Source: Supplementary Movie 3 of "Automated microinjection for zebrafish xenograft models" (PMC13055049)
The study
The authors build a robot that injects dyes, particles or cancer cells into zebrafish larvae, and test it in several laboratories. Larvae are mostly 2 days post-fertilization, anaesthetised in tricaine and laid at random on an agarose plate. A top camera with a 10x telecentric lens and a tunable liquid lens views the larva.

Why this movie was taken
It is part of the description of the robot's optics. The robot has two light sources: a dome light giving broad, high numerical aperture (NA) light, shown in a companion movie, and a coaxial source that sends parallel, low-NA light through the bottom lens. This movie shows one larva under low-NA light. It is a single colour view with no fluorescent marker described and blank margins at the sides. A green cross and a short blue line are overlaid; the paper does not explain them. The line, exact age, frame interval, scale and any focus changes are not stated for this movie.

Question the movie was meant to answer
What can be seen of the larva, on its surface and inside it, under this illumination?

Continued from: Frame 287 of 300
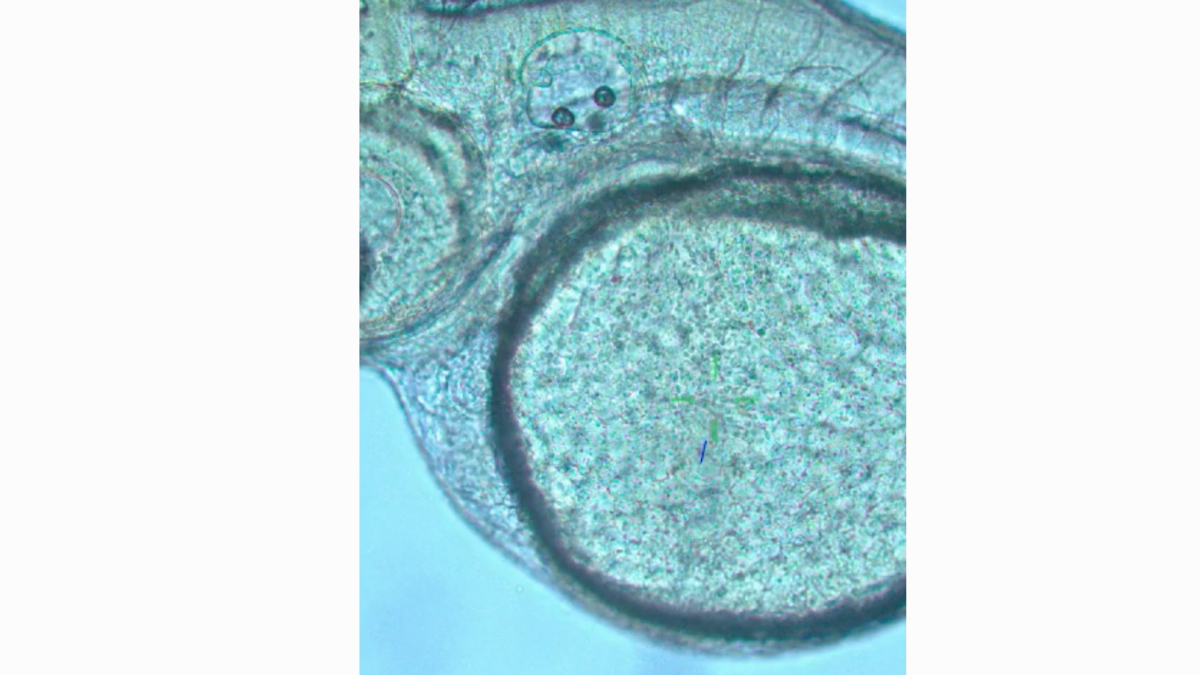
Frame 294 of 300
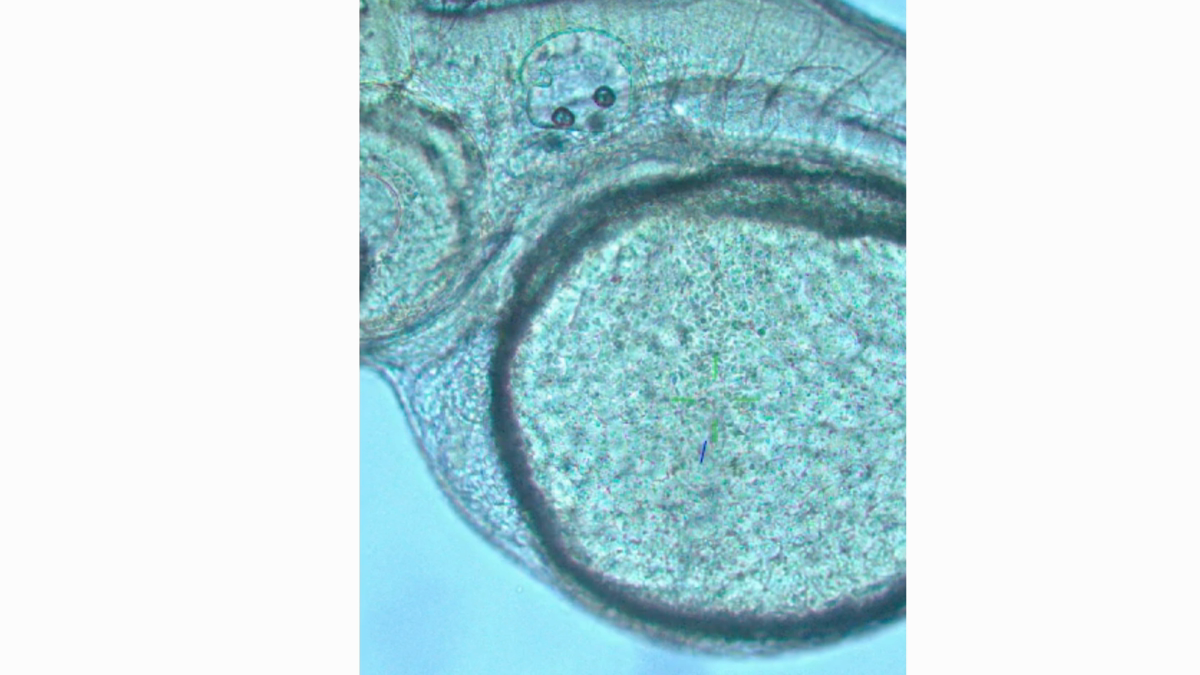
The heart moves on by one picture, from filling of the lower region to blood lying just beneath the patch nearest the head. At frames 287–288 the blood-like tint is gathering in the lower tissue. From frame 289 it lies farther toward the head, below the curved edge of the patch, and sharp grain stands out in both regions. This matches the moment in the first beat, around frames 24–27, just before blood entered the patch, so it is probably blood on its way from atrium to ventricle. Neither chamber wall is clear enough to prove this.

The arrangement then stays identical to frame 294 because a single picture is being held, so its stillness is not a pause between contractions. The held picture is also sharper, which exaggerates the grain in both places and need not mean that both chambers are full.

The grains over the mid-yolk stop with the held picture too, so this is not a halt of venous return. The ear, trunk and pericardial outline are unchanged.

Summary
The anaesthetised larva keeps its heart and circulation working while its body muscle stays quiet and its yolk cell, a slowly used food store, holds still. The recording covers only about two heartbeats: after a separate first frame, one clip of about 60 frames is shown nearly five times, restarting at frames 61, 121, 180, 240 and 299. In each beat a blood-like tint gathers in the lower pericardial region (frames 20–22), moves toward the head (24–27), fills the patch nearest the head (28–34) and fades from it by about frame 38. The lower region is therefore probably the atrium and the patch the ventricle. The second beat follows the first by about 25–28 frames; the frame interval is unknown, so no heart rate follows. Over the mid-yolk, grains that are almost certainly red cells move ventrally in the common cardinal vein, by about half to just over one grain-width per new picture, while the yolk beside them stays still. Ear, trunk and pericardial outline did not change. Because the clip repeats, it cannot show whether the larva's condition lasted.

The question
Largely answered. Low-NA light clearly shows outlines and dense structures: the otic vesicle and its two otoliths, the layered eye, trunk segment boundaries, the dark yolk edge and granular yolk, and the thin pericardial wall (frame 1, and throughout). Inside the intact body it reveals the beating heart, with blood probably passing from an inflow to an outflow chamber (frames 20–38), and the position, width and flow direction of the common cardinal vein over the yolk (frames 2–49). It does not resolve valves or the chamber walls throughout a beat, nor let single blood cells be followed for long. In the companion dome-light movie, the yolk edge is bright instead of dark, which supports refraction as the cause of the rim here, and the tint of blood in the heart is easier to see. Low-NA light gives sharper edges of ear, otoliths and trunk. Age, focus and perhaps the larva may differ, so this is not a strict comparison.

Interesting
First, blood tint travels one way through the heart, from the lower region to the patch nearest the head, and the companion movie shows the same two regions taking turns about every 27 frames, without a looped clip. There the lower region stays full for longer and then empties abruptly as the upper one fills, as expected of an atrium. Confidence is moderate; a myl7 heart-muscle reporter with a gata1 red-cell reporter would name the chambers.

Second, the vein's flow keeps its ventral direction through both beats, with no reversal. The step per picture varies, but the spacing of pictures is uneven, so pulsing cannot be judged. Confidence in direction is high, in speed low. Timestamped fast imaging would show whether flow is pulsed, which matters for injecting cells into this vein.

Third, a pale rounded outline beside the patch appears at the same phase of both beats, when the patch is pale. It could be a fold of emptied ventricular wall or a chamber edge at another depth. Confidence is low; imaging the beat through depth would separate these. The apparent pause in each repeat (frames 49–60, 111–120, 170–179, 230–239) is a held picture and should not be read as a tricaine effect.

